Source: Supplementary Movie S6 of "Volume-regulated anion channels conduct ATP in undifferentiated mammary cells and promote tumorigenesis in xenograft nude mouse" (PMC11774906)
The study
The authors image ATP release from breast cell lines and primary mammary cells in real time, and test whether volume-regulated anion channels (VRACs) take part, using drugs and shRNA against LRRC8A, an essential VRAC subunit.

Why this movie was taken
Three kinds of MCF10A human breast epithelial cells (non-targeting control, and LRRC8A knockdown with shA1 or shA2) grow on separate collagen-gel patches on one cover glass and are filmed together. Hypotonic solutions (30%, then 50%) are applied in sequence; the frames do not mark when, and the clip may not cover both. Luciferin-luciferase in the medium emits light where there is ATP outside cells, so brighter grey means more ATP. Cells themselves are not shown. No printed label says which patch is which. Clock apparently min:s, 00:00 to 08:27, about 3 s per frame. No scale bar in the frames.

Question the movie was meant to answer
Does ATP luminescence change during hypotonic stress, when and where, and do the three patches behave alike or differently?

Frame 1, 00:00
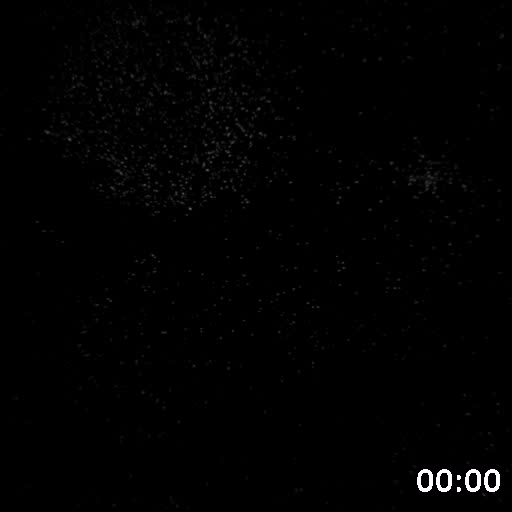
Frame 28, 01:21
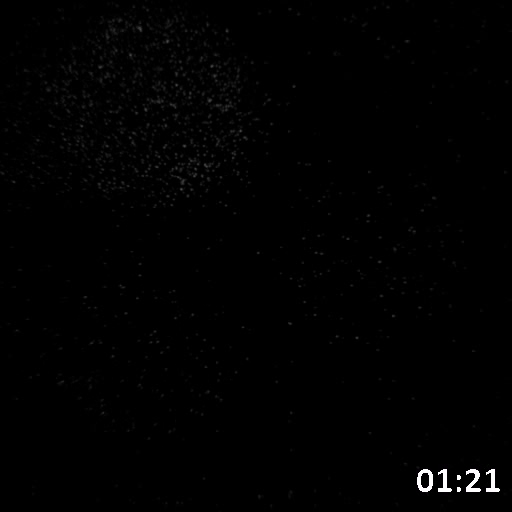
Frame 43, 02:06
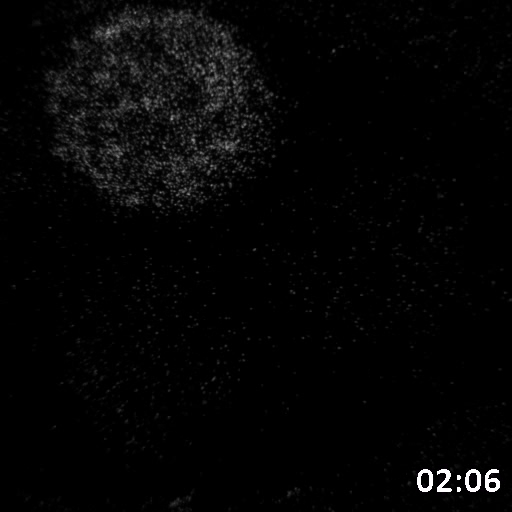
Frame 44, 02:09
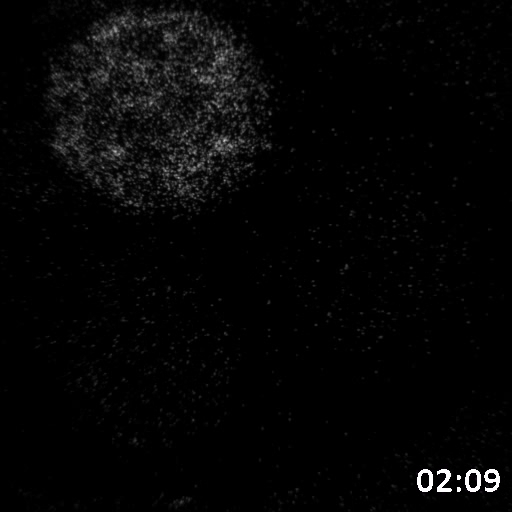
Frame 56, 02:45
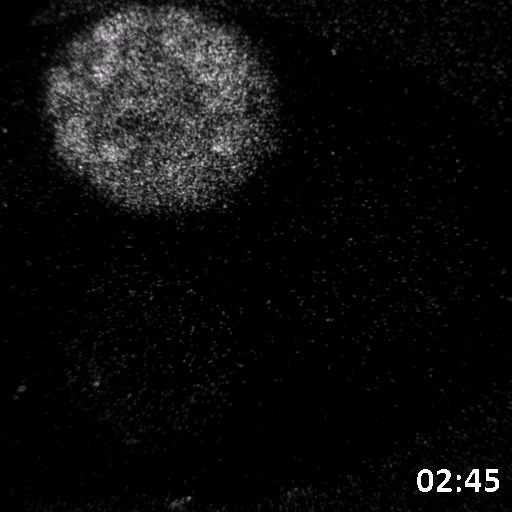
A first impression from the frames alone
The patches differ more in speed than in final fold change: the ratio between patches widens, then returns close to its resting value. By the notes' readings, the strong patch starts about 6-7 times brighter than the weak ones, leads by more than 20 and 30 times near 02:45, and ends at about 8 and 14 times. The second patch therefore nearly regains its resting ratio, and the third does so partly. The late difference could then be mostly a standing gain factor, such as cell number, ectonucleotidase activity, available luciferase or basal release. The response-specific difference would be how fast ATP release switches on. Inference: residual LRRC8A could give slow activation rather than a simply smaller response, or a second, slower release route could remain in the weak patches. This changes how a knockdown effect should be scored, by rate and by fold change rather than by brightness alone.

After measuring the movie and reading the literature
Knockdown patches release less ATP, and more slowly
On one cover glass given 50% hypotonic solution, both patches with LRRC8A knocked down (2 of 2) brightened about 8 and 15 times less and also more slowly than the control patch, but the claim that the ratio 'returns to rest' fails, and the slowness was absent in the 2 knockdown patches of the S1P movie.

What fails comes first. The claim that the brightness ratio returns to its resting value needs a valid resting value, and this clip has none. Its dip at frames 11-15 and its peak near 290 s line up with the 30%-to-50% switch and the 740 s peak of Fig 6A, so it begins about 460 s into the record, after minutes of 30% stress (alignment inferred). In those early frames 80-91% of weak-patch pixels are black, and a plausible hidden offset moves the early ratio between 2 and 7. Before any stress the three plotted traces lie together within line thickness. The title claim is reversed too: late levels differ about 8 and 15 fold, half-rise times only 1.4-1.6 fold.

What is seen: the displayed ratio does climb and fall, 6 to 21 to 8 for shA1 and 7 to 40 to 15 for shA2. Both knockdown patches (2 of 2, one cover glass) are slower than control: half-times 234 and 262 s against 165 s, with 56 of 56 weak sub-blocks later than the slowest control sub-block. Onset differs by only about 20 s. At equal brightness the knockdown patches still climb more slowly, a simulated dimmed control keeps control's timing, and light or flow from control does not explain it.

What speaks against generality: in the S1P movie 0 of 2 knockdown patches are slow; they follow control at about 2-3% of its brightness and fall with it. Some of that may be stray light, though one patch slightly leads control, which stray light would not do. Unmodified cell lines also differ in speed on a shared glass (Fig S2A). No second hypotonic knockdown movie was available.

Mechanism is untested. With DCPIB, MCF10A cells show an essentially flat trace under 50% stress (Fig 2A), which argues against a large DCPIB-insensitive slow route and favours residual channels acting in cells that stay swollen (Fig 5B). But the construct with less residual LRRC8A mRNA in MCF10A, shA1 (Fig S3C), gives the larger late signal, so a simple dose explanation is not supported.

The paper plots these traces and discusses only peaks. The nearest other paper, PMC8401269, plots similar time courses that I could not view. What remains is modest: since knockdown traces are still rising late, peak scoring understates early suppression. Unclipped raw data, cell counts, a second glass and DCPIB on knockdown cells would decide.

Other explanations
1) Standing gain factor (cell number, luciferase, ectonucleotidase), the reader's reading. For: could scale amplitude; cells per patch were not counted. Against: a pure gain leaves timing unchanged, yet the best single lag is 57-66 s and still leaves 2-4% residual; raw traces coincide before stress within line thickness. 10% as main cause.
2) Stray light from control. For: Video7 weak patches fit as 1.8% and 2.7% copies of control, residual under 1%; removing 2% in S6 would raise the frame-56 ratio to 50-196 and the half-time to 252-324 s. Against: Video7 right patch slightly LEADS control (best lag -4 frames; 10% time 63 vs 81 s); the region beyond the dark glass in S6 lags by 7-8 frames; the gap between S6 patches reaches only 2.4 grey. 30% that it matters to the early weak signal; it cannot explain the late rise.
3) Ordinary culture-to-culture kinetic variation. For: unmodified lines on one glass already differ (Fig S2A: MDA-MB231 rises slower than MCF10A), and MCF10A controls peak at about 300-400 s in Fig 2. Against: both S6 knockdown patches are slow on the same glass, same line. 25%.
4) Control decline or ceiling. Control drops 14%; weak patches rise about 3-fold after frame 65, most of the ratio's fall. Minor contributor.
5) LRRC8A-independent slow route. Weakened by flat DCPIB trace; DCPIB may hit other targets. 15%.

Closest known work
PMC11774906 (source, opened): same experiment; Fig 6A plots it, scored by peak. PMC8401269 (same group, 2021, opened by keyword): NTControl vs shLRRC8A in three lines, 50% after 30%; time courses in its Fig 2a, which I could not view, may already show the same slowing; text mentions kinetic variation among lines and scores peak. PMC5958052 (opened by keyword): Lrrc8a-null beta cells give glucose-evoked Ca2+ responses delayed but not abolished, similar peak; different stimulus, cell and readout. PMC8229958 (Maxi-Cl review, abstract only): an alternative ATP route. What is left as new: only a measurement of how much slower the plotted knockdown traces are, on one glass.

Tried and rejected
Black cut-off as cause of the delay: simulated scaled copy does not reproduce it. Halo or flow from control: near-far test negative. Local gap subtraction: slowing stays, end ratios become 10.4 and 23.2, so even the late ratio depends on the background chosen. Display saturation: at most 1.3% of control pixels. Duplicate frames: none. Pure lag plus scale: 2-4% residual. Repeat in Video7: came out against. Video3 inspected, one control culture only; other5 summarised only. Not possible here: raw camera data, cell counts, ATP calibration, DCPIB on knockdown cells.

